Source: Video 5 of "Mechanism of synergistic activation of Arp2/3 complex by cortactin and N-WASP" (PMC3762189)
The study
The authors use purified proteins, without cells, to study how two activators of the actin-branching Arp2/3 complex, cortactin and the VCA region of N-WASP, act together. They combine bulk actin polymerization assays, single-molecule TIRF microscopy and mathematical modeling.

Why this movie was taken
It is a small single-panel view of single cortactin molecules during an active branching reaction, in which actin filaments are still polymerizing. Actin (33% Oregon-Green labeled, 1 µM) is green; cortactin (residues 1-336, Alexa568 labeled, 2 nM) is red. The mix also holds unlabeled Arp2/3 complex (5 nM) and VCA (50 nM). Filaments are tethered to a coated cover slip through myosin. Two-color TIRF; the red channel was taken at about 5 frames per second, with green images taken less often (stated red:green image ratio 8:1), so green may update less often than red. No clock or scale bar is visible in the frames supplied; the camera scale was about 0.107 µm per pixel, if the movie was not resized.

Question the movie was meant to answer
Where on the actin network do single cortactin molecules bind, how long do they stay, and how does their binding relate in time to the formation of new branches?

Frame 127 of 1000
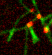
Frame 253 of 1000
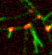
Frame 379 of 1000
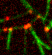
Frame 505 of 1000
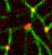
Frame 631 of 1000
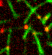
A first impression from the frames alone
One spot on the upper-right filament takes up cortactin from frame 58 to the end, even after most visible actin there is gone. Seen: cortactin sits at nearly the same place at frames 58-457, is absent at 485-542, is back at 571-631 and 685-689, and is there again at 825-999. The notes treat the late 'resident molecule on the short actin at upper right' as separate from the early central-to-upper junction, but by eye on the contact sheets they coincide within about a spot width. Inference: this may be one long-lived binding site, such as Arp2/3 left at an old junction on a now bleached filament, recruiting cortactin many times. A sticky patch of cover slip would give the same record, and then the residence times here would not describe branches at all.

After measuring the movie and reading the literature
Cortactin keeps returning to one actin junction
One spot where two actin filaments meet was seen to gain cortactin seven times in about four minutes, but actin never left it and the last stay was probably about 0.1 micrometre away; the source paper already infers that cortactin leaves and rejoins branch points many times.

The reader saw cortactin return to one place on the upper-right filament and asked whether it marked a surviving Arp2/3 site or a sticky patch of glass. Two tests that would decide this cannot be run here: Arp2/3 is unlabelled, and no movie shows this surface without actin or Arp2/3.

The return is real at this one site. Where the central and upper-right filaments meet, red switches between background and single-molecule brightness with seven arrivals, occupying 65% of frames. Several gaps were missed by the reader.

Two parts of the claim fail. Actin never leaves: site green stays at 76 or more, against 17 for bare field, and is ~100 when cortactin is away. And the late episode is centred about 0.9-1.4 px from the earlier ones. Drift estimates conflict in y, so I call this shift probable.

After the frame-801 arrival a green arm appears beside the site, in 0 of 3 updates before frame 825 and 16 of 16 after 873. However, one of three control points nearby shows nearly the same, 15 of 16. A nascent branch is therefore only about as likely as not.

Glass is an unlikely but not excluded cause. Early cortactin moves with the filament (rho 0.78), but later episodes show no such correlation or the wrong sign. No multi-landing place was off actin here (0 of 6) or in Video 4 (0 of 42), yet Video 3's only one was on surface without visible filament. The paper's tracking required overlap with actin.

Places that cortactin leaves are refilled within 200 frames in 18 of 52 departures here, 89 of 477 in Video 4, and 4 of 55 in Video 2, which has no Arp2/3. Rates are 0.0098, 0.0047 and 0.0017/s; without this site the first is 0.0080 (CI 0.0041-0.0130), above Video 2 (CI 0.0004-0.0036). The paper's junction on-rate predicts 0.004/s. Junction exchange fits best; that Arp2/3 is the cause is inferred from one control movie that also differs in actin density and frame rate.

The source paper infers that cortactin 'likely dissociates and rebinds branches many times', and Fig 8A shows this site occupied at 414 and 468 s and bare at 540 s. Figures 6 and its supplement argue against bleaching as the cause of short stays.

What is left is a demonstration, plus a weak lead: this site refilled about twenty times faster than the average junction rate. It was chosen after the fact, could contain several complexes, and has two gaps that may be blinking. Labelled Arp2/3 would decide.

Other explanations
1. Sticky cover slip patch, ~8%. For: Video 3's only place with >=3 landings (1 of 1) was a flickering spot with no visible filament, so such patches exist in this assay; the motion test for frames after 253 does not exclude it. Against: early red moves with the filament, actin always present, 0 of 6 multi-landing places here and 0 of 42 in Video 4 were off actin, though actin covers much of the field late.

2. One Arp2/3 complex left on a bleached filament, ~5%. Against: the filament is not gone, and centres differ by 0.9-1.4 px. No debranching seen. Untestable without labelled Arp2/3.

3. Blinking, ~15% for the 10- and 16-frame gaps, <5% for longer gaps. The two example traces in Fig 6 supplement 1B show single-step loss without return, only two traces.

4. Side binding at overlapping filaments, ~12%. Two stays of ~45-50 s exceed the 8 s mean side lifetime, but others are 2-7 s, which fits sides as well as junctions.

5. Drift making one fixed site look like two, ~25%; field estimates disagree in y.

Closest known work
PMC3762189 (source; passages opened): nearest. Same molecules, same field; infers many rebinding cycles per branch and gives rates. Left as new: one junction followed through 7 arrivals, and a refill count for vacated places; a demonstration of what it inferred.
PMC10816697 (passages opened): Arp2/3 left on the mother filament regrows a branch at the same place without NPF; no cortactin imaging.
PMC11102864 (passages opened): cortactin bridges activated Arp3 and daughter filament.
PMC6057921 (passages opened): yeast Abp1 binds sides briefly, junctions stably.
PMC3762362 (passages opened): WASP does not rebind once a branch forms.
PMC13348673 (abstract only): phosphate controls survival and regrowth of left-over Arp2/3.

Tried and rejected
Video 5 as a crop of Video 4: best match 0.46, rejected. Whole-field drift correction: polluted by new actin. Late motion test: no or wrong-signed correlation, so it does not support the reading after frame 253. New-arm length along a fixed line: 2 to 12 px and erratic. Arm test with control points: 1 of 3 controls behaved like the site, so anchoring is unproven. Off-actin landing rate: too few candidates. Video 3 refill rate: only 2 events.

